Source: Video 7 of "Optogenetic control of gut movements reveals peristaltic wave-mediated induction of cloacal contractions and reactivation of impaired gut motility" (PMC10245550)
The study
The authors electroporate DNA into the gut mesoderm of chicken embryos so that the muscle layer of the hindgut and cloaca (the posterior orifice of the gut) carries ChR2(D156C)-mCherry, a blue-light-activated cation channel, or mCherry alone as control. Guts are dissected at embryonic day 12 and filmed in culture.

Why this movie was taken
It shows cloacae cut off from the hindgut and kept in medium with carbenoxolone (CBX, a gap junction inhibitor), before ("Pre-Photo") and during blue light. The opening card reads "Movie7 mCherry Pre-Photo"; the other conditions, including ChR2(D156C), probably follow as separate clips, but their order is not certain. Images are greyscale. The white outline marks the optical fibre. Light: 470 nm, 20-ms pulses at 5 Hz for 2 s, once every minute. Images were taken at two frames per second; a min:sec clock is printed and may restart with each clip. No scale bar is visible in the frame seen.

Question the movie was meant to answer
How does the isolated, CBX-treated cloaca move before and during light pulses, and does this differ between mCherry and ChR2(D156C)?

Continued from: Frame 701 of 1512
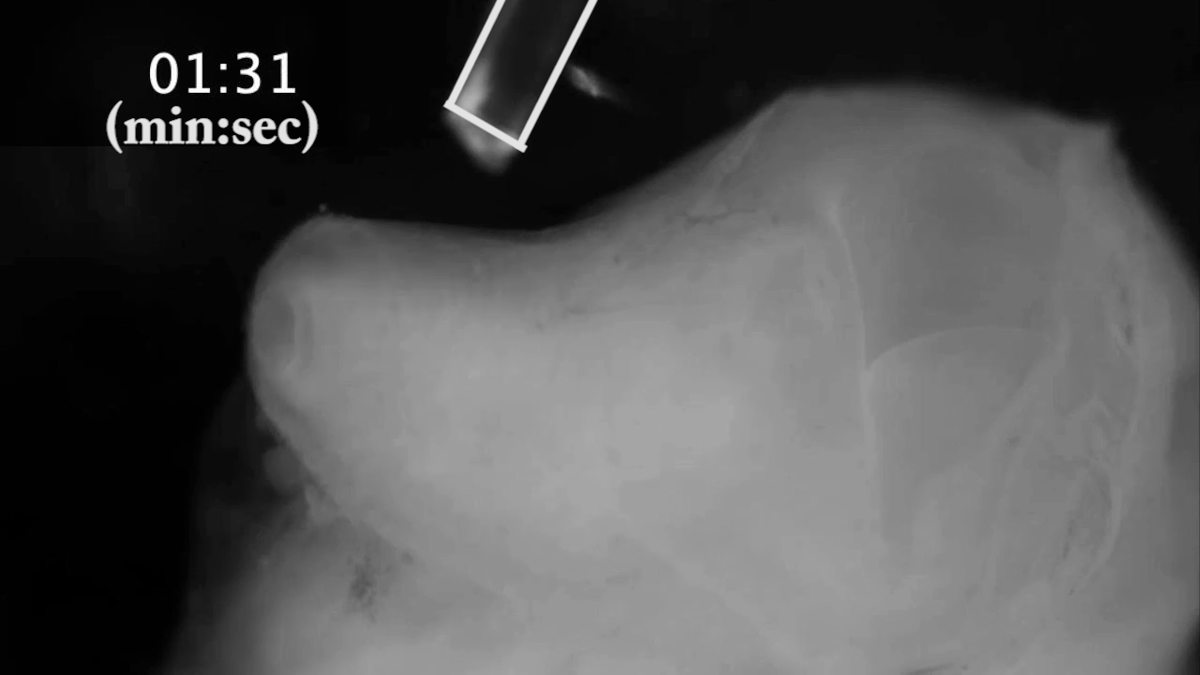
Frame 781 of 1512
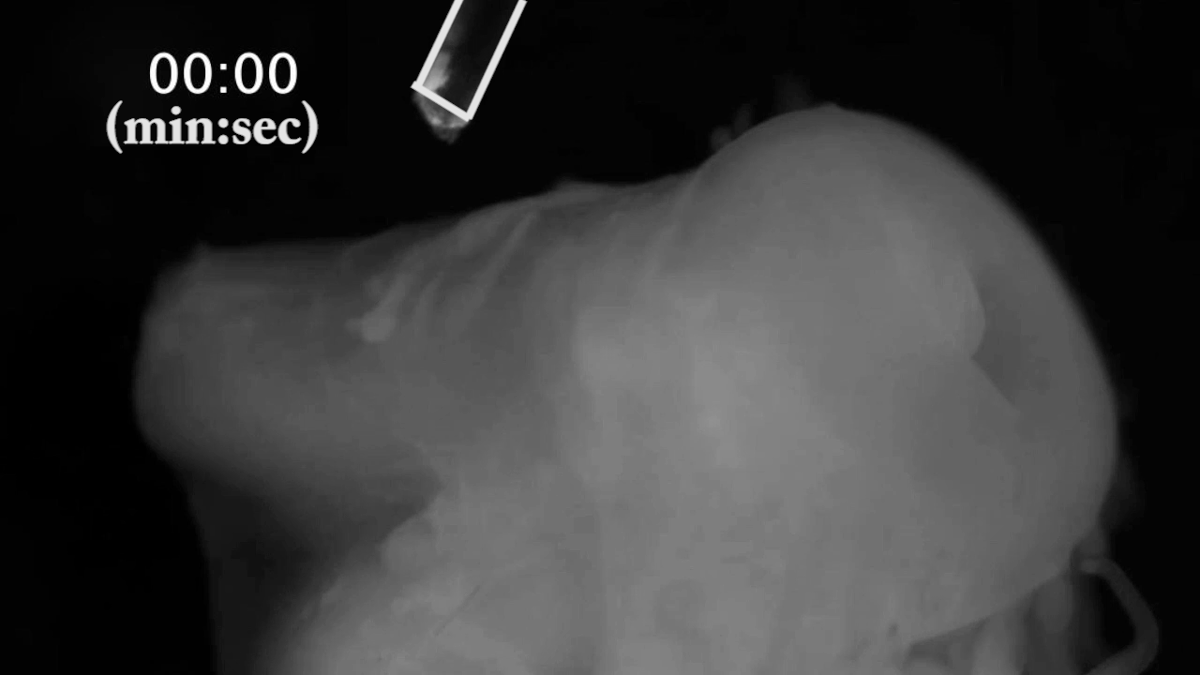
The movie now turns to a cloaca electroporated with ChR2(D156C)-mCherry, still before illumination, so its muscle should carry the channel in a mostly closed state. At 0:00 its fibre-facing wall runs almost straight toward the free end, while the opposite end is broadly rounded. This is a different cloaca, so its shape cannot be read as a change from the control, and one moment cannot show whether the muscle is relaxed or holding tone.

Any movement in this clip should again come from muscle, pacemaker cells or nerves. One caution is that slow-closing channels like D156C, in other work, accumulate in the open state under dim light, so stray blue light could leave a small depolarizing leak. The control's illuminated clip has ended after two marked trains without a consistent response, setting the comparison: here, contractions should follow each train more reliably than this tissue's own unlit activity would predict.

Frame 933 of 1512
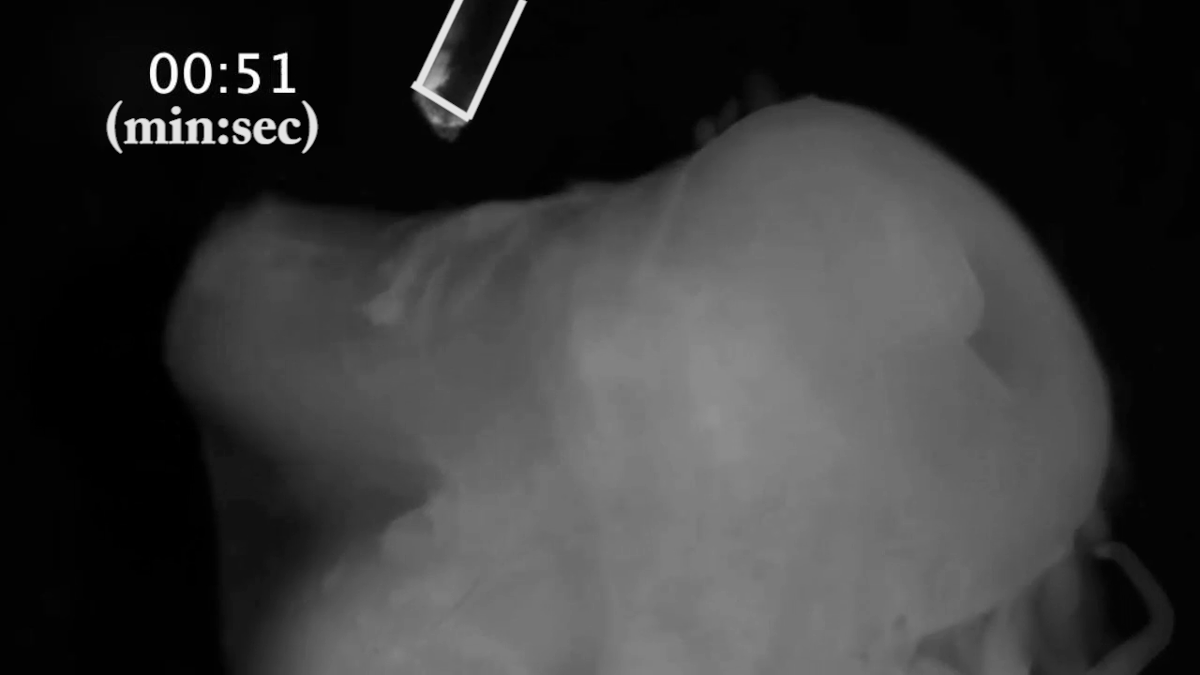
The ChR2(D156C) cloaca contracts without marked light. Its free end stays almost still to 0:17, then within about five seconds bends toward the fibre and draws inward, peaking at 0:22. It gives back part of that by 0:28, tightens a little at 0:30-0:33 and more fully at 0:38, then relaxes slowly to about 0:49. By 0:51 it is already lifting again. The fibre-facing wall turns concave with each bout, while the rounded end shifts only slightly, so muscle along that wall is probably shortening, with a little movement of the whole piece.

A calcium rise probably starts each contraction, and partial release between them suggests bursts of activity on top of retained tone, from muscle, pacemaker cells or nerves. Intervals of roughly 8-16 seconds resemble the control's unlit series, so the channel is not needed to explain them, although leak through it cannot be excluded. Carbenoxolone has evidently left this tissue able to contract too. A single bend after a later light train will therefore not be enough to show that the channel drove it.

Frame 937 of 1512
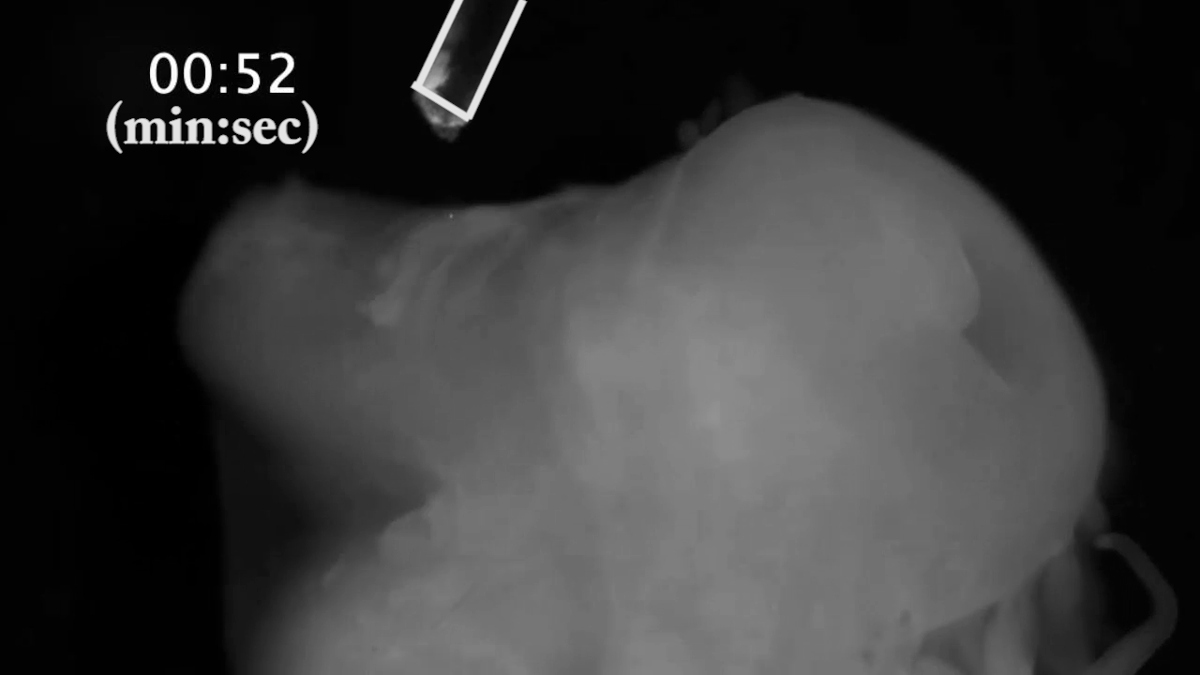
The ChR2(D156C) cloaca is in the middle of another quick contraction, starting from the tone it still held and with no light marked. In about one second, 0:51 to 0:52, its free end lifts toward the fibre and pulls inward, while the crest of the rounded end moves the opposite way, toward it. The middle of the fibre-facing wall stays nearly still and becomes more concave, so this is shortening between the two ends and not drift of the whole piece.

The speed is similar to that of the fastest unlit contractions of the control, and suggests a burst of electrical activity admitting calcium to many muscle cells almost together. Residual coupling or enteric nerves could synchronize them despite carbenoxolone, but a strong local contraction could also pull both ends passively. This unlit tissue can therefore produce fast contractions, so speed alone will not identify a light-driven response later; repeated timing after each train will matter more.

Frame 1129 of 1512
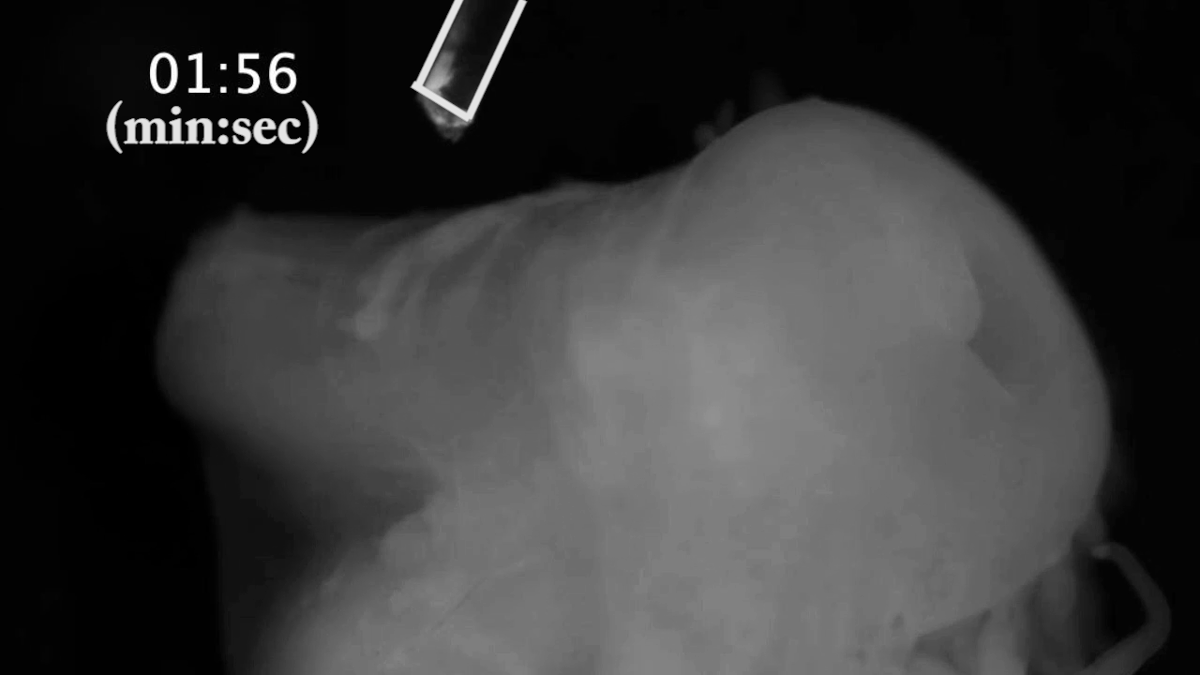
The unlit ChR2(D156C) cloaca keeps contracting and relaxing instead of holding one bend. The contraction under way completes at 0:54-0:57 and is released by about 1:08. A second, equally large one lifts and draws in the free end from 1:08 to 1:13-1:17 and is released by 1:31. A third begins abruptly after 1:33: the end first pulls inward, peaking at 1:35-1:36 with little lift, and then bends fully toward the fibre by 1:42 before sinking back by 1:56. The fibre-facing wall flattens with each release, and the end returns to about the same place each time, so contractions ride on a small, steady tone.

Repeated calcium rises in the muscle, started by the muscle itself, pacemaker cells or nerves, probably drive the cycles, with peaks roughly 20 seconds apart. In the second contraction, bending fades before the inward pull; in the third, the pull comes first. Bending and shortening are therefore partly separate, suggesting that different muscle regions take part at different moments, as incomplete coupling in carbenoxolone might allow. With spontaneous contractions this frequent, some will fall just after a light train by chance.

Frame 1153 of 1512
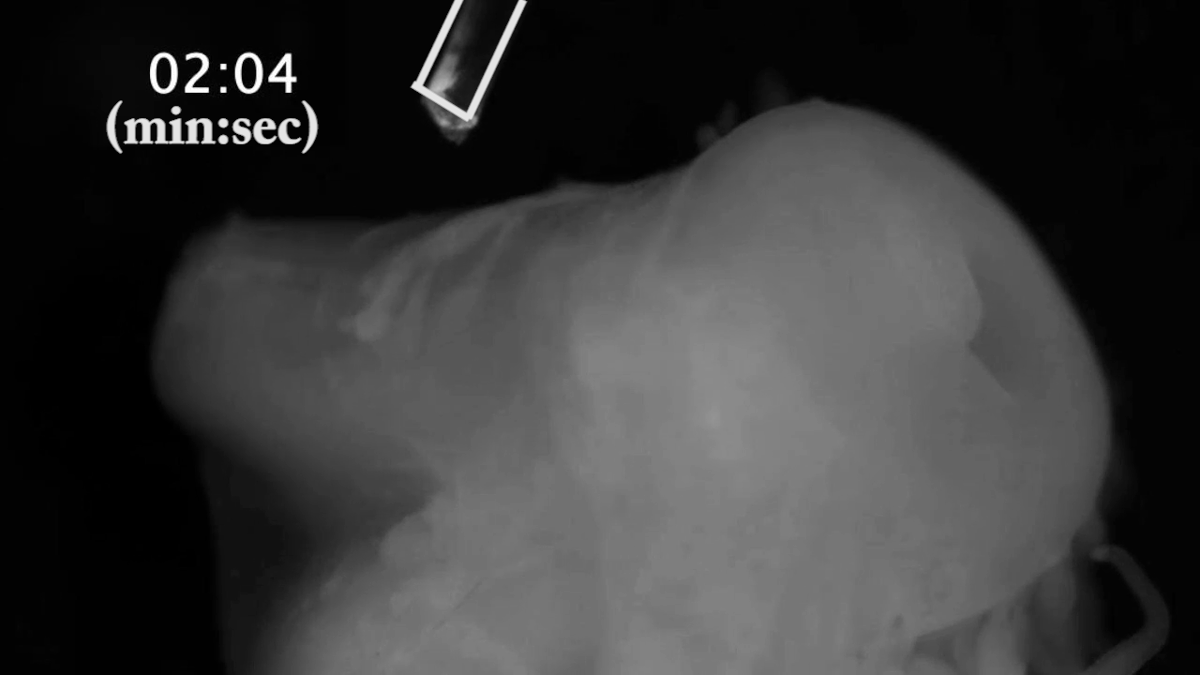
The unlit ChR2(D156C) cloaca is still relaxing, now very slowly. Its free end creeps a little farther outward and away from the fibre between 1:56 and 2:04, while the rounded end and the middle of the fibre-facing wall stay in place. The movement is small but goes the same way throughout, so the muscle near the free end is probably losing more of its remaining tone as calcium stays low and myosin switches off, with the elastic wall settling toward its resting length.

No new contraction starts here. The last bend peaked at 1:42, so peaks roughly 20 seconds apart would have put the next near 2:02; its absence at 2:04 may mean a pause or simply a slightly longer interval, and the clip ends too soon to tell. The free end has still not returned to the fully extended posture it held at the start of the clip, so some tone remains. That residue could come from the muscle's own activity or from a small channel leak, which this view cannot separate.

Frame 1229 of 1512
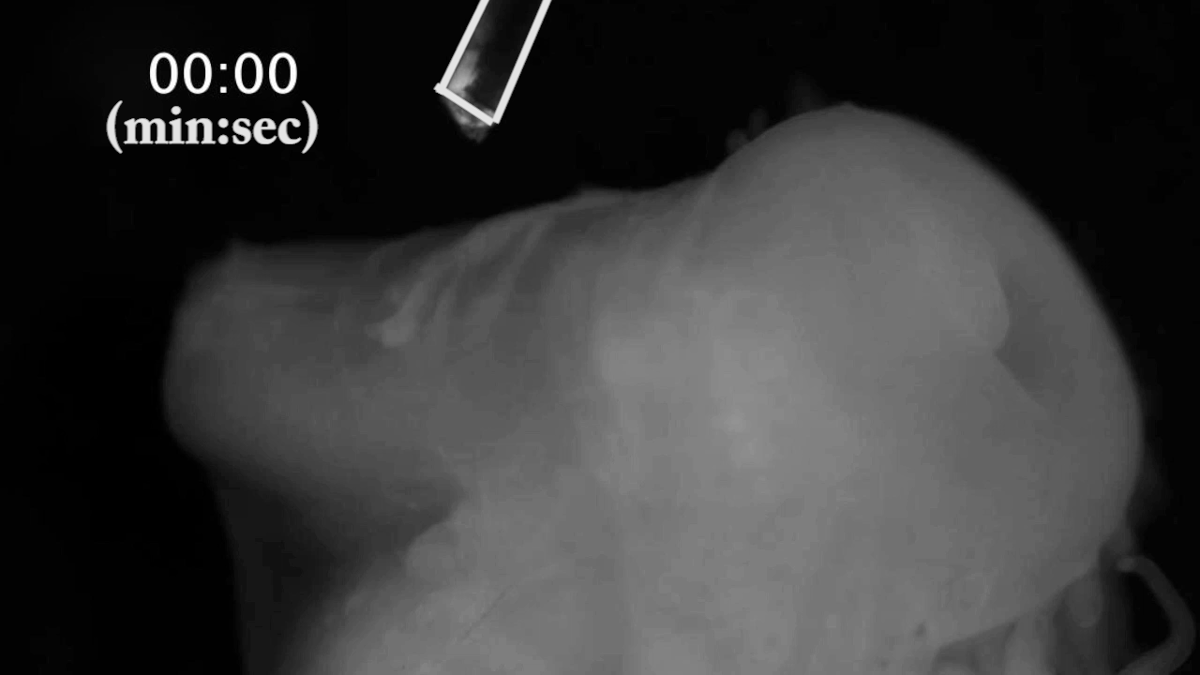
The ChR2(D156C) cloaca enters its illuminated clip more relaxed than it ended the unlit one. Its free end reaches farther outward and away from the fibre, and the fibre-facing wall slopes more evenly toward it. Fibre, wall folds and rounded end have all shifted together by a similar amount, as a move of the whole field would produce, but the free end's displacement differs from theirs, so the chamber itself has lengthened and unbent.

The muscle near the free end has probably kept losing tone, continuing the slow creep seen at 2:04, though contractions during the unrecorded gap cannot be excluded. The clock reads 0:00 and no light is marked, so this posture is not evidence of a response to a train. It gives no sign that channels are already leaking enough to hold the wall contracted. The muscle therefore starts with ample room to shorten, and a bend after the first train should be easy to see, but only repeated timing will separate it from this tissue's spontaneous contractions.

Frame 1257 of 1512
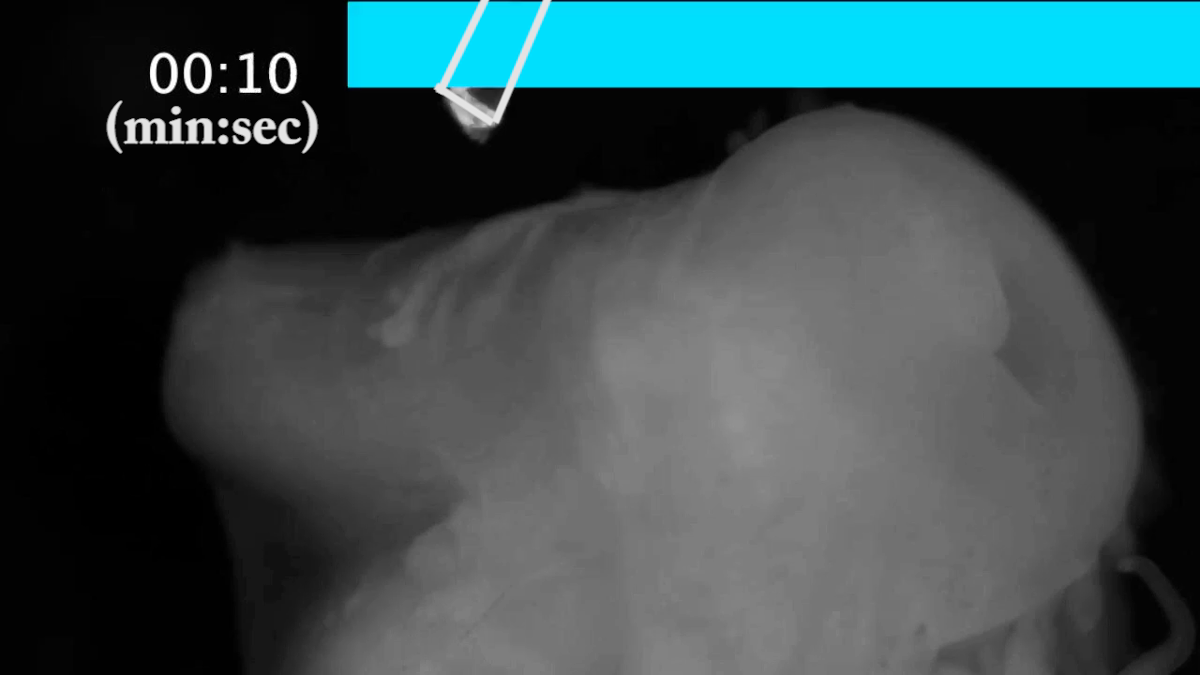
The ChR2(D156C) cloaca stays relaxed for the ten seconds before its first marked light train. The free end, the fibre-facing wall and its folds hold their positions from 0:00 to 0:10, and the rounded end shows no clear change of shape. The slow loss of tone has therefore probably run out, with the elastic wall near its resting length and muscle calcium low. A twitch shorter than the one to two seconds between views could have been missed.

The light marker is on at 0:10, but no contraction is visible yet. That does not count against the channel: the opened channels must first depolarize each muscle cell, probably enough to open its voltage-gated calcium channels, before calcium can activate myosin and build force. This quiet baseline is cleaner than the control's, which had already jerked before its first train. A bend in the next few seconds would be more persuasive, though this tissue also contracts spontaneously.

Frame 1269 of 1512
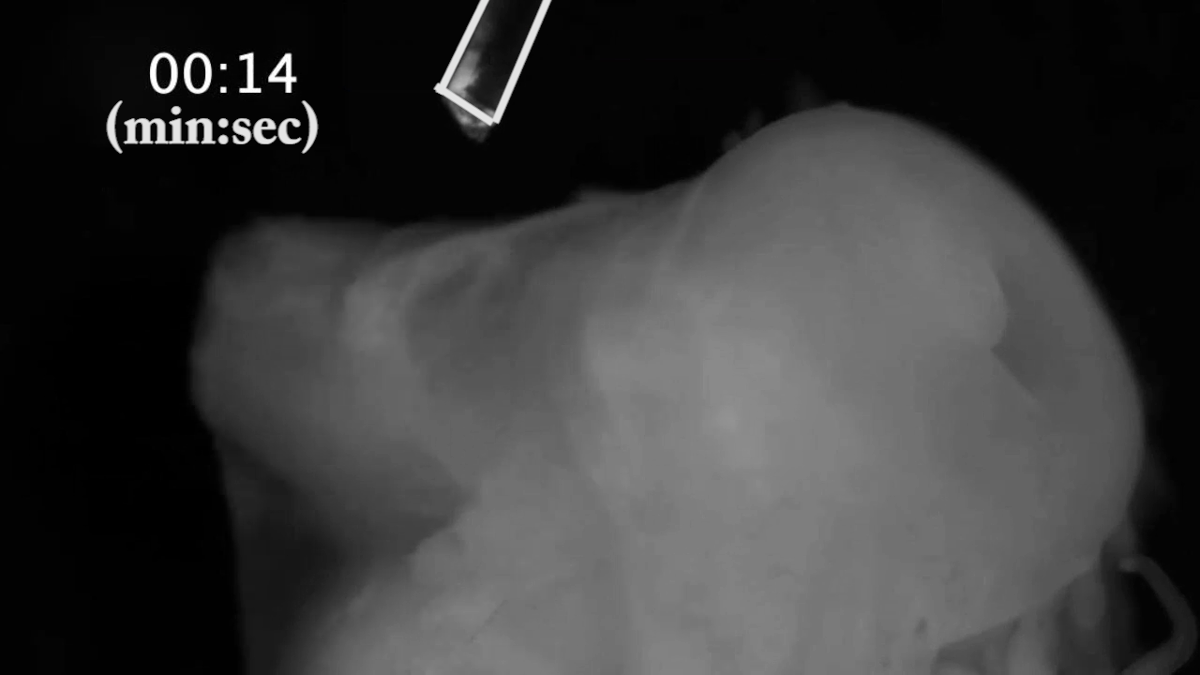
The ChR2(D156C) cloaca contracts during its first light train, after being still beforehand. Nothing moves between 0:10 and 0:11; by 0:12, with the marker still on, the free end has pulled inward and begun to lift toward the fibre. It keeps shortening and lifting to 0:14, after the light is off, while the rounded end stays in place. The narrow folds in the wall gather into a broad ridge with a hollow beside it, so the wall is crumpling as its muscle shortens.

The roughly one-second lag fits opened channels depolarizing muscle, calcium entering and myosin building force. Continued shortening after the light could reflect D156C's slow closing, though muscle is slow to relax anyway. If carbenoxolone blocks coupling as intended, cells could still contract together because each is lit directly.

This start is sharper than the control's gradual lift around its first train and favours a channel-driven response, but spontaneous firing remains possible until later trains repeat it.

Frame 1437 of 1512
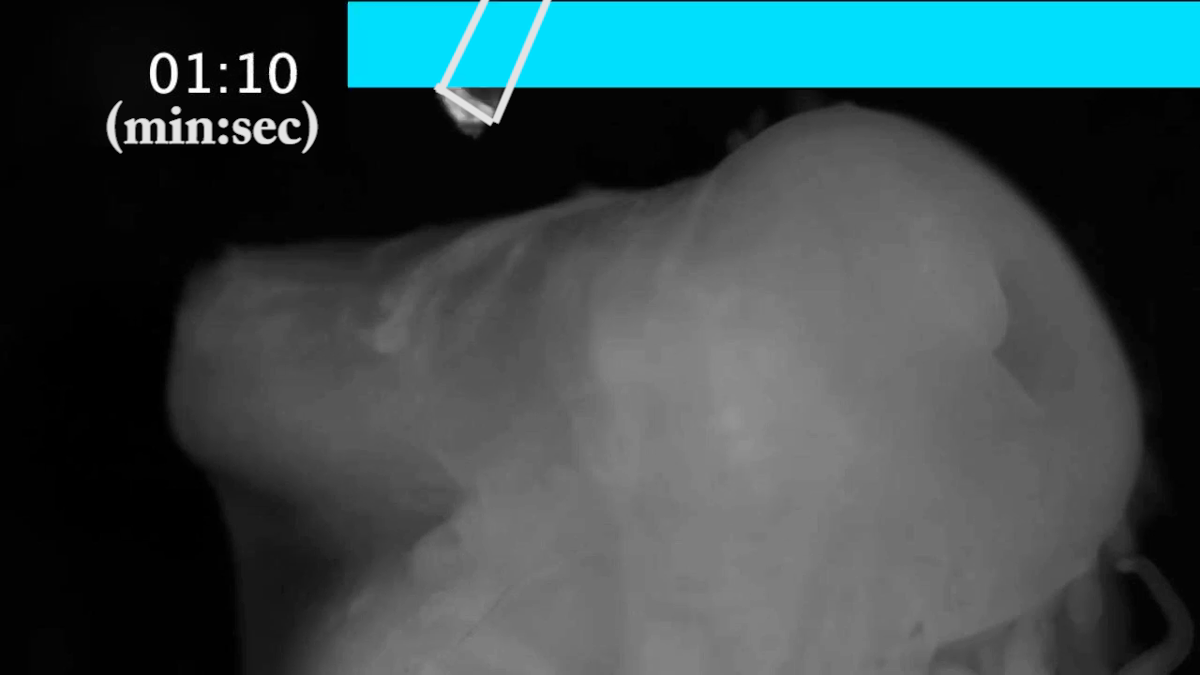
The ChR2(D156C) cloaca finishes its first light-associated contraction, contracts once more without light, and meets the second train extended again. The bend toward the fibre peaks at 0:16 and collapses by about 0:19, while the inward pull is greatest at 0:18 and fades gradually, mainly between 0:20 and 0:29. Bending and shortening therefore fade at different rates, either because muscle of different orientation relaxes differently or because opposing muscle joins later and straightens the chamber. The rounded end barely moves as the broad ridge thins back into narrow folds.

At 0:34-0:37, with no light marked, the free end draws in again almost as far as before, with a shorter and weaker bend, and the ridge re-forms; it then relaxes slowly to 1:10. This is most likely the spontaneous activity already seen in this tissue, although channels lingering open could make the muscle easier to fire. Its bend also vanishes before its pull, so this sequence belongs to the muscle and is not a signature of light.

Muscle calcium is probably low again by 1:10, where the marker is on with no contraction yet, which the roughly one-second lag seen before would allow. More than 30 quiet seconds after the unlit contraction make this a fair repeat test.

